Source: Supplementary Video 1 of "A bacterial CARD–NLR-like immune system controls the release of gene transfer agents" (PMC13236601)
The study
Gene transfer agents (GTAs) are domesticated, phage-like particles that package pieces of the host bacterium's DNA. The authors study how C. crescentus controls GTA production and release, using genetics, sequencing and microscopy.

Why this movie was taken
It is part of the basic description of GTA activation in single cells, and is the first of three example time-lapses of this strain. The cells lack rogA, the master repressor of GTA synthesis, so GTAs can be switched on. They carry a reporter, PgtaT-mNG: the promoter of the core GTA gene cluster drives mNeonGreen from the separate vanA locus, so green reports activity of that promoter. Green fluorescence is shown with the grey phase-contrast image in a single panel. Cells sit on an agarose pad made with spent medium at 30 °C. Images were taken every 10 min; the printed clock runs from 0 to 90 min. The scale bar is probably 2 µm (stated for the matching figure).

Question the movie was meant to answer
How do the reporter signal and the phase-contrast appearance of individual cells change over time in this strain?

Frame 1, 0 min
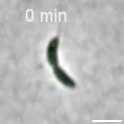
This is a single *Caulobacter crescentus* cell late in its division cycle: a curved, roughly 4 µm body (if the bar is 2 µm) pinched near its middle, where the division machinery is drawing the envelope inward. A faint thin extension at one pole may be the stalk, which would make that half the future stalked daughter and the other the swarmer; the frame doesn't settle this, nor whether the two cytoplasms are already separated.

Normally RogA silences the GTA programme by repressing *gafYZ*, whose products activate the core cluster. Without RogA a subpopulation of cells builds phage-like particles that package pieces of their own DNA (PMC11150451). Spent medium probably mimics the crowded, nutrient-poor conditions of stationary phase. mNeonGreen, made from a separate locus, reports promoter activity, not particles, and because it accumulates and must mature, it lags. Phase contrast reports how dense the cytoplasm is. GTA production is known to end in lysis in *C. crescentus* cultures (PMC9632790), so cell integrity is worth following here.

For now the cell is intact, with dense, dark cytoplasm and a sharp outline. A compact, still denser patch sits in the half with the possible stalk, about a fifth of the cell's length from that pole; one frame can't say what it is. The reporter is weak but present, stronger in that half, so the promoter is probably at low or early activity, although one frame cannot separate that from background.

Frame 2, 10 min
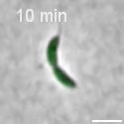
The core GTA promoter is now clearly active: mNeonGreen has more than doubled along the whole cell within 10 minutes, which makes the weak signal at the start more likely to have been early expression than background. mNeonGreen matures with a half-time of about 12 minutes in yeast (PMC8938947). If it is similar here, some of this rise is protein made before the movie began and now becoming visible.

Both halves brighten, including the half away from the possible stalk, which was almost dark before. Either the halves still share cytoplasm, or each is transcribing from its own chromosome copy. The signal's lean toward the convex side is probably a slight offset between the two channels, not protein localisation.

The cell is still growing and dividing. It has lengthened by about 3–4%, too little to dilute the reporter much, and its waist has narrowed and paled in phase contrast, as expected if the division ring is still drawing the envelope inward. Its cytoplasm remains dense and its outline sharp, so promoter activation has not yet visibly compromised the envelope.

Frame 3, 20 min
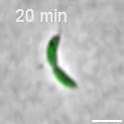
The core GTA promoter is still delivering product: mNeonGreen rises again, by about the same amount in both halves of the cell. The two halves therefore either share a cytoplasm or run the same programme in parallel. The cell lengthens by another 2–3%, so synthesis and maturation are outpacing dilution. Because the reporter lasts much longer than the interval, this doesn't show whether the promoter is firing faster or simply still on.

The waist narrows slightly further by its width, though it pales no more, so division may still be advancing, more slowly than in the first 10 minutes.

The dense patch in the half with the possible stalk is compact again after looking broader at 10 min, and lies a little nearer the pole. It could be a storage granule or other condensed material; a cluster of GTA components is possible, but nothing here labels particles. Dense material alone darkens this merged image, so the patch is not evidence that mNeonGreen is excluded from it.

The outline stays sharp and both halves retain their reporter, so there is no sign of leakage or lysis.

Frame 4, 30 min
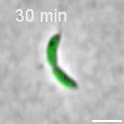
The cell keeps accumulating mNeonGreen in both halves, by about as much as in the previous interval, so the core GTA promoter has probably stayed active, although late maturation of protein already made would contribute too.

Growth continues: the cell lengthens by about 4%, its largest step so far, and is now about a tenth longer than at the start. The waist, in contrast, has stopped narrowing. The cell is therefore elongating while its division stalls. In nutrient-rich conditions a pinched *Caulobacter* cell would usually be close to separating by now. Nutrient limitation could explain the delay, as could the GTA programme drawing resources or disturbing the chromosome; this movie can't separate these.

The dense patch in the half with the possible stalk stays in place. *Caulobacter* growing in minimal medium typically holds one or two polyphosphate granules per cell (PMC13250506), so a storage granule is a plausible guess, but the patch is unlabelled. In the other half, the darker concave margin has no matching dense body in phase contrast; it is where the offset reporter signal is weakest.

The envelope still looks intact, with no loss of cytoplasmic density or reporter.

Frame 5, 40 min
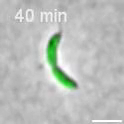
The core GTA promoter has very probably kept firing, because mNeonGreen rises again in both halves of the cell. mNeonGreen matures with a half-time of about 12 minutes in yeast (PMC8938947), and bacterial mRNAs last only minutes, so a rise sustained at nearly the same rate for 40 minutes is hard to explain by late maturation of an early burst alone. The cell has grown only slowly, so even a constant rate of synthesis would give this steady climb.

The waist is no narrower, yet the cell lengthens by a further 3%. Division is stalled while wall growth and protein synthesis continue, so this is not a general shutdown. Most of the added length so far lies in the half with the possible stalk.

The dense patch in that half persists at the same site, as a stable body would.

Both halves retain their reporter and a sharp outline, so the envelope still appears to be holding.

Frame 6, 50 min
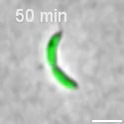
The cell keeps adding to its mNeonGreen pool at close to the earlier rate, so the core GTA promoter is very probably still on. Both halves gain similar amounts and stand at nearly the same average level. Their difference is too small to show that they are separate compartments: two halves sharing cytoplasm would look like this, and so would two separated halves running the same programme.

The cell continues to elongate by about 3%, making it roughly 17% longer than at the start, while the waist keeps its width. Elongation and division therefore remain uncoupled.

The dense patch persists in the half with the possible stalk and stands out more, mostly because the cytoplasm around it has gained reporter. The rest of that half stays as dark in phase contrast as before, so it shows no measurable loss of cytoplasm. Both halves keep their shape and reporter, which argues against a breached envelope so far.

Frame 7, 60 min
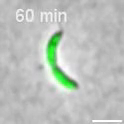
The cell adds still more mNeonGreen, so the core GTA promoter was probably still on until recently. The gain over this interval is a little smaller than before, though a few of the brightest spots now reach the display's limit and hide some of it. The half away from the possible stalk brightens clearly, and the two halves are again at nearly the same level.

The cell's growth is slowing too: it lengthens by only 1–2%, about half its earlier pace. Reporter accumulation and elongation slackening together would fit a cell running short of nutrients or diverting its resources, but the movie reports neither.

The dense patch in the half with the possible stalk, which had hugged the convex side, now looks more diffuse and reaches toward the concave side. The dense material may have shifted, or the cell may have rolled slightly; one frame doesn't show which, or whether it involves DNA, storage polymer or GTA components.

The waist is unchanged. Both halves keep their shape, dark margins and reporter, so the cell has not lysed.

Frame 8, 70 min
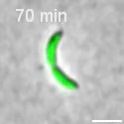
The cell's reporter pool is levelling off: mNeonGreen gains only about 4% in 10 minutes, against more than 14% in the interval before. Only a small part of the cell is at the display's limit, so this is probably a real slowdown. In non-lysing cells of a related strain without *lypABC*, the signal past its peak fades by only a few percent per 10 minutes, so loss of reporter alone can't balance the earlier rate of production. Supply of new reporter has probably dropped, whether through lower promoter activity or a general fall in protein synthesis.

Elongation has almost ended as well, with the cell about a fifth longer than at the start and the waist unchanged.

The half with the possible stalk again holds a compact dense patch against its convex side, slightly nearer the pole than the diffuse form at 60 min. A persistent body that shifts a little fits better than dispersing material; its identity is unknown.

The cell keeps its reporter and its dark, sharp margins, so 70 minutes of accumulating promoter output have passed without visible lysis.

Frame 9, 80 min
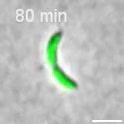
The cell contracts. After growing for over an hour it becomes about 4% shorter and covers about 6% less area, while every earlier interval lengthened it. Its cytoplasm looks slightly darker in phase contrast, and mNeonGreen becomes brighter per area although the total in the cell is unchanged. The same contents therefore seem to fill a smaller volume, as they would if the cell lost water or turgor, rather than leaking through a breach. Neither the background sharpness nor the cell's edges point to a focus shift as the cause.

In other recordings of this strain, cells also contract during the last one to three frames before they empty. Reporter-positive cells that lack *lypABC* contract too, yet stay dense for hours, so contraction alone is not lysis and does not need those genes.

The unchanged reporter total also means that little new mNeonGreen is now being added, though more of the cell is at the display's limit than before. The dense patch keeps its position against the convex side. No reporter has visibly escaped, and the waist remains unsevered.

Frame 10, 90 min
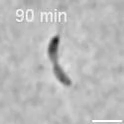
The cell has lysed. Between 80 and 90 min it lost all visible mNeonGreen from both halves, and its body paled and lost most of its bright phase halo as dense cytoplasm escaped. Neither promoter shut-off nor bleaching fits: in non-lysing cells without *lypABC* the reporter fades over hours while the cell stays dark.

The remnant is almost 20% shorter than at 80 min, and slightly shorter than the cell was at the start, so the wall has recoiled as turgor collapsed. It keeps its curve and constriction, so the contents probably drained through a breach rather than a shattered envelope. Because cells lacking *lypABC* don't empty this way, those genes are very probably needed. No homologues of known holins or endolysins were found among the genes induced with *Caulobacter* GTAs (PMC9632790), so the mechanism need not copy the familiar phage one. Released particles aren't visible.

Both halves emptying within one interval fits connected cytoplasm, but two lyses closer together than 10 minutes would look the same. The half with the possible stalk stays darker, and its densest spot lies almost where the patch was at 80 min, with the pole drawn back toward it. That dense material was probably retained.

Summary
Without RogA, *gafYZ* and then the core GTA cluster can be switched on, so a cell can begin making phage-like particles. This *Caulobacter* cell was already constricted and weakly expressing mNeonGreen at 0 min. Reporter then rose almost linearly and about equally in both halves until 50–60 min, so the promoter was very probably active for most of that hour. From 60 to 80 min it levelled off; only a small part of the cell was at the display's limit at 70 min, so supply of new reporter had probably fallen.

The cell grew by about 20% in length by 70 min, at roughly 3% per frame until growth slowed at 60–70 min. Its waist narrowed during the first 20 minutes and then stalled. At 80 min the cell contracted by about 4% in length while keeping all its reporter.

Between 80 and 90 min it lysed, losing all visible reporter, much of its phase density and most of its halo. The remnant was almost 20% shorter but kept its curve and waist, so the wall probably held its form. Lysis could free particles, but none are visible here.

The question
Promoter output accumulates first while the cell stays dense; then the cell contracts, and reporter and density are lost within one interval. The frames at 0, 20 and 50 min show the rise, 70 min the plateau, 80 min the contraction, and 90 min the pale remnant.

For this cell the movie answers clearly: GTA promoter activity precedes lysis, with at least 80 minutes between detectable reporter and rupture. The three cells in the other two examples of this strain follow the same order over about 70–100 minutes, though their remnants continue to pale after the reporter has gone. These are chosen examples, so the frequency in the strain stays unknown. In the recordings without *lypABC*, the promoter still fires but cells stay dense for hours while the reporter fades, and propidium iodide brightens strongly only after about 10 hours or more. Activation alone is therefore not enough for rapid lysis. No movie shows that particles were made or released.

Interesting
First, the constriction stalls after 20 minutes while the cell elongates. GTA activation may block late division, perhaps through DNA damage or resource diversion; nutrient limitation may suffice. I am fairly sure of the stall, though the waist is near the resolution limit, and unsure of the cause. Compare reporter-positive and reporter-negative siblings on the same pad, with labelled FtsZ and DNA.

Second, the cell contracts before it empties, as the other cells of this strain do. Cells lacking *lypABC* contract as reporter approaches or passes its peak, so this may be a turgor or membrane change upstream of lysis. I am fairly sure of the contraction, unsure of the cause. A membrane-potential dye with imaging every few seconds would show whether membrane energy collapses first.

Third, the remnant keeps its shape, and its densest material stays almost where the patch was. A local breach may leave most of the wall intact and trap nucleoid, granules or particles. Both halves empty within the same interval, so they may share cytoplasm, but confidence in that is low. Label peptidoglycan, DNA and capsid, use cryo-electron tomography, and photobleach one half before lysis to test connection.

